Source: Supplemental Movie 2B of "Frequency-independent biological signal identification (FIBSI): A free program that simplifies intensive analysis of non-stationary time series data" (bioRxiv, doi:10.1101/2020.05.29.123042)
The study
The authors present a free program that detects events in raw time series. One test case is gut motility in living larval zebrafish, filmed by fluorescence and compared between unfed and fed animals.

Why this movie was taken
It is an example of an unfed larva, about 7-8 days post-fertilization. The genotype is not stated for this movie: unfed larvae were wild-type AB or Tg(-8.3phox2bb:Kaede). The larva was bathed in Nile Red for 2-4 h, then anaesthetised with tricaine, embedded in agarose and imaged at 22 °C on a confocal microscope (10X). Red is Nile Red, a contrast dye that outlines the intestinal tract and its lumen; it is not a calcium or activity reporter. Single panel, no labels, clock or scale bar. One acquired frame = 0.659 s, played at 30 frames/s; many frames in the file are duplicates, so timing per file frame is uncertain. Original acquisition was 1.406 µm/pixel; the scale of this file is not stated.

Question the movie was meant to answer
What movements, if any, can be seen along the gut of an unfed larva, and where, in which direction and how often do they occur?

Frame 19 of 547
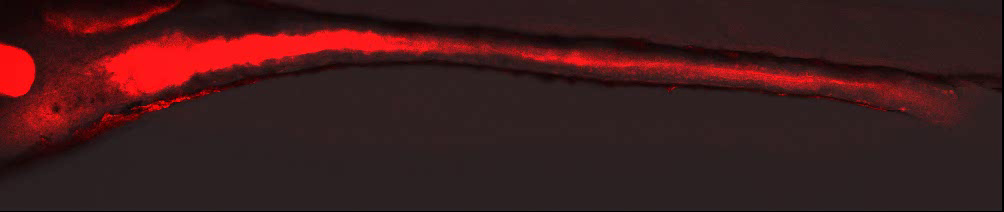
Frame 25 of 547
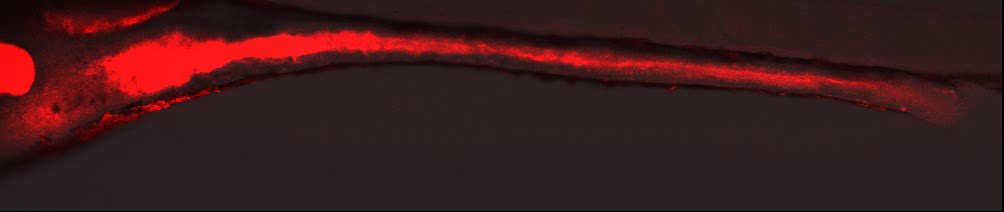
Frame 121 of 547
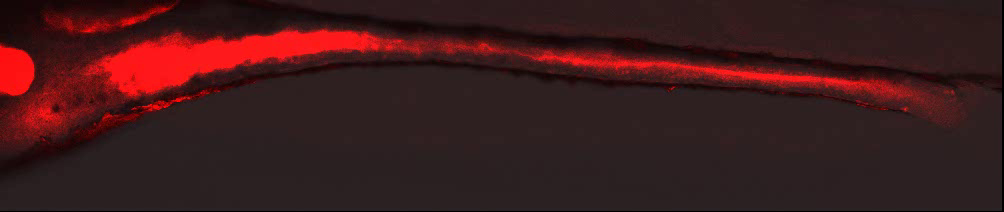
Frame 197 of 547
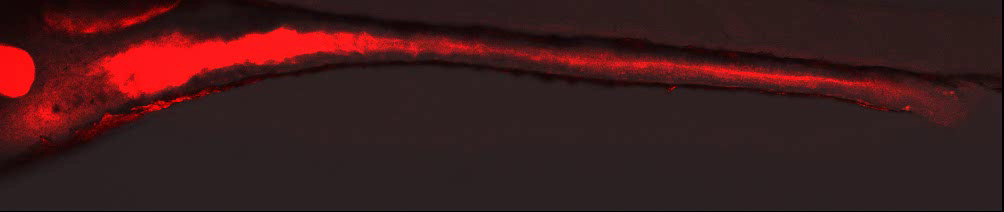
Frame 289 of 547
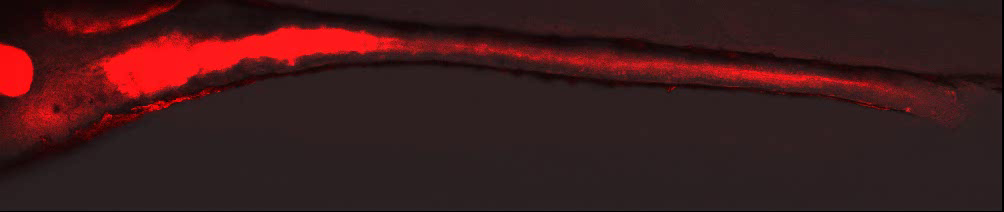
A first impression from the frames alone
Each early ventward wave has an abrupt rear edge, then contents reappear off-axis on the ventral side. In the kymograph the lumen fills gradually, over roughly 10-30 frames. It clears within a few frames near 55, 143 and 222, then refills toward the ventral wall rather than on the original axis. Frames 63, 157 and 235 show this as a second patch of Nile Red-labelled contents left behind the advancing one. A ring that closes incompletely would let contents leak back, so part of each bolus is retropulsed. The ventral bias is unexplained. It could reflect an asymmetric ring, longitudinal muscle displacing the gut, or a shift in the optical section. The refill is clear after the first two waves, weak after the third and hard to see later.

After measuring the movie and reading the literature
Gut contents reappear off-centre behind contraction waves
In one unfed zebrafish larva, dyed gut contents lay a few micrometres nearer the belly just behind all six tailward contraction waves while the outer gut wall barely moved; after two of the six waves the dye spread back toward the head, but whether fluid truly flowed backward is untested.

Backward flow itself cannot be tested in this movie, and two measurements speak against the simplest version. In wave 1 the refill starts near x=570 and spreads both headward and tailward, which a leak from the tailward bolus would not predict. Dye gains there exceed the loss by a third, so contents also enter the optical section.

What is seen is still real. The midgut of this unfed larva fills, clears abruptly and refills. At x=560 dye mass falls from 56 to 40 around frame 56 and is back at 58 by frame 64; wave 2 does the same, wave 3 weakly, and later waves hardly at that site. Behind all six complete waves the dye lies 1.4-2.9 px (about 2-4 um) nearer the belly, more than random windows of the movie give (p=0.023 with hand-picked wave times). So the sideways part is more regular than the first reader thought, and the refill less so.

The reader's refutation test was whether the outer wall moves with the dye. It does not: the ventral outer edge moves 0.1-0.6 px and wall texture does not slide at the rebound, in a test that recovers an injected 5 px shift. The lumen changes shape inside a nearly still tube.

Headward spread of the refill is robust in 2 of 6 waves, at about 13-17 um/s; wave 3 refills tailward and the rest do not resolve. Beside the refill in wave 1 a gap opens at x=620-700, where the ventral edge of the dye rises about 12 px and the dorsal edge falls about 4 (frames 64-75). I first took this pinch as the general driver. It is strong in one wave, mild and later than the refill in two, and near absent in three.

In the other four movies the ventral shift repeats in one (2E, with a visible S-bend), is reversed in one (2C) and is not above chance in two (2A, 2D). The claim therefore covers one larva.

The paper plots it without naming it. Fig 4D matches this movie's peaks by eye, and Fig 4E marks refill peaks after the first three waves as separate events, whereas Fig 3D-E predicts one per wave. Whether this changes the reported rates is untested.

The nearest paper opened, PMC8821699, shows descending and ascending muscle waves around a bolus; reflux in incomplete peristalsis is long known. Fast volumes of particles would separate backflow from out-of-plane re-opening.

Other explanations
1. Whole-gut or stage shift: outer walls move <=0.64 px ventrally while dye moves 1.4-2.9 px; no axial sliding at rebound. 5%.
2. Contents re-entering the optical section (lumen rolling or re-opening out of plane): favoured by refill starting at x=570 and spreading both ways in wave 1, by tailward refill in wave 3, and by gains exceeding loss by 34%. Stable wall texture argues only against a focus jump of the whole gut. Main cause of the refill 40%.
3. Backflow squeezed from a mid-bolus pinch: fits wave 1 in timing (620-710 loses mass as 520-620 gains) and headward spread; against: bidirectional order, and in waves 2-3 the pinch minimum comes after the refill. 25%.
4. Leak through one incompletely closed off-centre ring (first reader): a headward edge fits 2 of 6; no opening is resolved. 15%.
5. New contents from the head side: x=470-520 holds too little dye in waves 1-2; possible for wave 3. 10%.
6. Saturation, bleaching, repeated frames: slow decline cannot make a dip and return within 5-10 s; no duplicates. 5%.

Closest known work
Nearest: PMC8821699 (opened by passages). Zebrafish larval circular-muscle Ca2+ waves start oral to a bolus, descend and also ascend (AW 14/22 events). Same: bolus-linked waves in two directions in the larval gut. Differs: muscle signal, fed larvae, AW read as reinforcing propulsion; content flowing back or dorsoventral asymmetry not in the passages read. Left as new: the dye position behind each wave.
PMC11611181 (opened by passages): mid-intestine waves anterograde only; mixing placed in the anterior intestine; no refill behind waves in the passages read.
PMC10998401 (opened by passages): dorsal bias of bacteria, tracers not biased, recorded when peristalsis had ceased; cites Kikuchi 2020 on anterograde/retrograde peristalsis, which I did not open and which may hold flow data.
PMC4745478 (abstract only): theory with reflux limits in peristalsis.

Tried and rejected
Duplicate-frame timing worry: rejected. Whole-gut shift and axial sliding: rejected. Retropulsion by every wave: rejected, robust headward spread 2 of 6. My own first version, a ventral pinch splitting each bolus and driving backflow: narrowed to wave 1. General ventral bias: rejected, 1 of 4 other movies same sign, 1 of 4 opposite. Sideways swing in all four other movies: withdrawn, 2 of 4 above random windows. The wall metric in a check is contaminated by dye light and was not used.

